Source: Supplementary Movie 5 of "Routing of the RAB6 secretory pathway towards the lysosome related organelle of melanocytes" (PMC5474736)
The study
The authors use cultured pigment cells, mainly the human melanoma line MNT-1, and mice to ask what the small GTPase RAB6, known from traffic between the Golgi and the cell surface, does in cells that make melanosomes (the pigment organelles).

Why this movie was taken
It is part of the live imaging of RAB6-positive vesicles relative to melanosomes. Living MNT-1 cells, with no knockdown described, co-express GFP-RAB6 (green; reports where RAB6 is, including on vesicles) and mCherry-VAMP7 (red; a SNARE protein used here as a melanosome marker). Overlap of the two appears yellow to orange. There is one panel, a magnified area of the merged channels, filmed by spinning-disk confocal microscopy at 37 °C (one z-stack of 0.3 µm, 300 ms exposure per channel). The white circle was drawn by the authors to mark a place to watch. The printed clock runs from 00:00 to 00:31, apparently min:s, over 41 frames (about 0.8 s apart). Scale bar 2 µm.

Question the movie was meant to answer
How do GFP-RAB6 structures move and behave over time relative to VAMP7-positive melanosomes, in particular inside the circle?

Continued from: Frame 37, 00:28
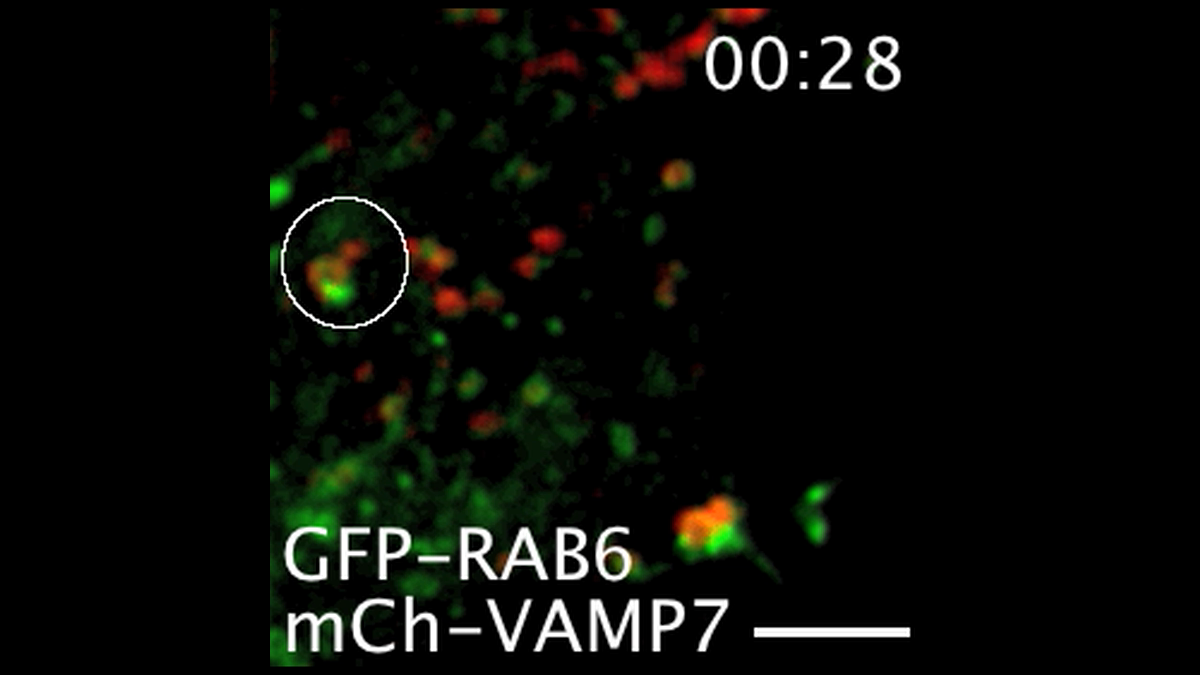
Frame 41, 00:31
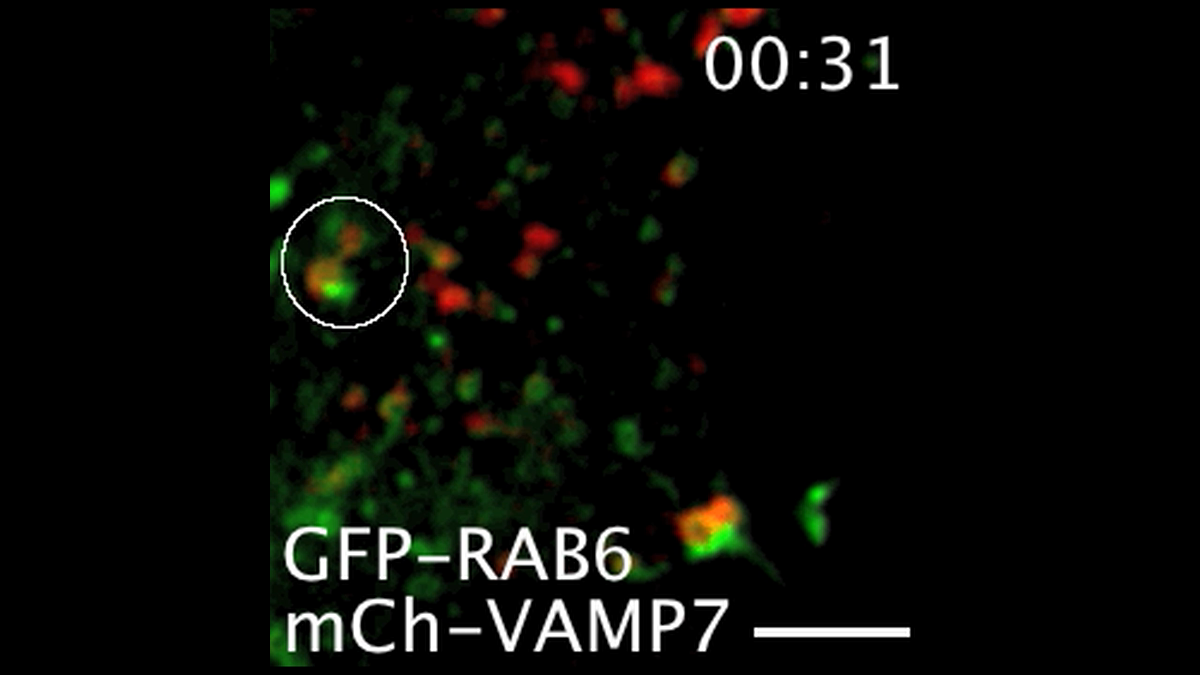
The circled melanosome ends the movie with its RAB6 carrier membrane still held on the lower flank, about 20 s after it first took up that position. The RAB6 cap stays compact, neither spreading around the VAMP7 rim nor dispersing, so stable tethering or docking is best supported; content delivery and fusion remain unproven. At the opposite flank, the VAMP7 lobe draws away by some 0.2 µm and is resolved as its own body by about 30 s, but VAMP7 signal between the two falls only to about half the lobe's level and does not disappear. This fits a short tubule thinning toward scission or undocking of the small body that came in earlier; complete separation is not shown.

Above the central group, a RAB6 structure lengthens, then resolves into two spots within about a second, consistent with tubule fission or two adjoining vesicles parting. Just outside the circle, a faint VAMP7 body shifts from its dual-positive neighbour toward a brighter melanosome, so these contacts keep being exchanged. The large VAMP7 cluster also keeps its RAB6 band, making it a second long-lived contact alongside many brief ones.

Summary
MNT-1 cells send RAB6 vesicles from the Golgi by motor transport, and this movie shows some of them meeting VAMP7-positive organelles, used here as melanosome markers. Most VAMP7 bodies stay nearly in place while small carriers move around them. The circled body carries both markers from 00:00, so some RAB6 was there before any visible arrival. A RAB6 carrier approaches at 00:07-00:09. At 00:10 a compact RAB6 spot appears on the body's flank, while a dimmer carrier on the incoming carrier's heading stops short inside the circle; the tracked carrier is more likely this one, and the spot probably came from another plane. The spot takes up the lower flank by 00:11 and becomes a crescent by 00:14-00:16. The waiting carrier, rod-shaped by 00:15, closes in at 00:22-00:23 and is no longer separate at 00:24, when the crescent is brighter and longer. RAB6 stays there as a compact cap until 00:31. A VAMP7 body collects on the opposite flank and is resolved from it, though not fully detached, by about 00:30. Elsewhere, several contacts last only seconds, whereas the large peripheral VAMP7 cluster keeps RAB6 at its side throughout, weakening at 00:04-00:08, and a further RAB6 structure moves in to join it at 00:20-00:24.

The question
The movie answers it partly. RAB6 carriers move in short directed runs, pause, and then pass VAMP7 organelles, touch them briefly or stay. In the circle, one RAB6 vesicle takes hold at 00:10-00:11, its approach not clearly seen, and a second is seen closing in at 00:22-00:24; RAB6 membrane remains on one flank until 00:31. About 20 s of shared position argues for tethering or docking over chance overlap; 00:16, 00:24 and 00:31 show this best. Yet a vesicle just outside the circle stays beside a melanosome for more than five seconds and then leaves, so lasting contact alone does not mean delivery. Fusion is not shown, because RAB6 neither spreads around the rim nor disperses, and no cargo was labelled. The identity of each carrier is also uncertain, since vesicles can enter or leave focus between frames.

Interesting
1. VAMP7 organelles differ in RAB6. The elongated group far from the circle stays RAB6-poor, while the circled body and large cluster hold RAB6. They could be different melanosome stages, or lysosomes. The difference is clear, its meaning uncertain. Co-staining for PMEL, TYRP1 and LAMP1 would test it.

2. A VAMP7 body draws away opposite the RAB6 cap at 00:28-00:31. VAMP7 is known to be recovered from mature melanosomes with the help of BLOC-3-activated RAB32/38 and myosin VI [PMC7308992], so delivery and retrieval might be coupled. Confidence is low, because a small neighbour may simply be undocking and a faint VAMP7 bridge remains. Faster volumetric imaging, with BLOC-3 or myosin VI depleted, would help.

3. RAB6 membrane persists near the cell edge. A forked structure stays in place from 00:00 to 00:31, appearing as two parts or one curved body, and thin RAB6 strands run from the large cluster from the start, the outer one becoming continuous with the cluster after about 00:20. A RAB6 structure moves in along the inner strand at 00:20-00:24. These may be vesicles queued at a cortical docking site and tubules along microtubules, or RAB6 in thin protrusions. Persistence is clear, the interpretation moderate to low. ELKS, microtubule and membrane labels, plus TIRF imaging of a secreted cargo, would distinguish them.

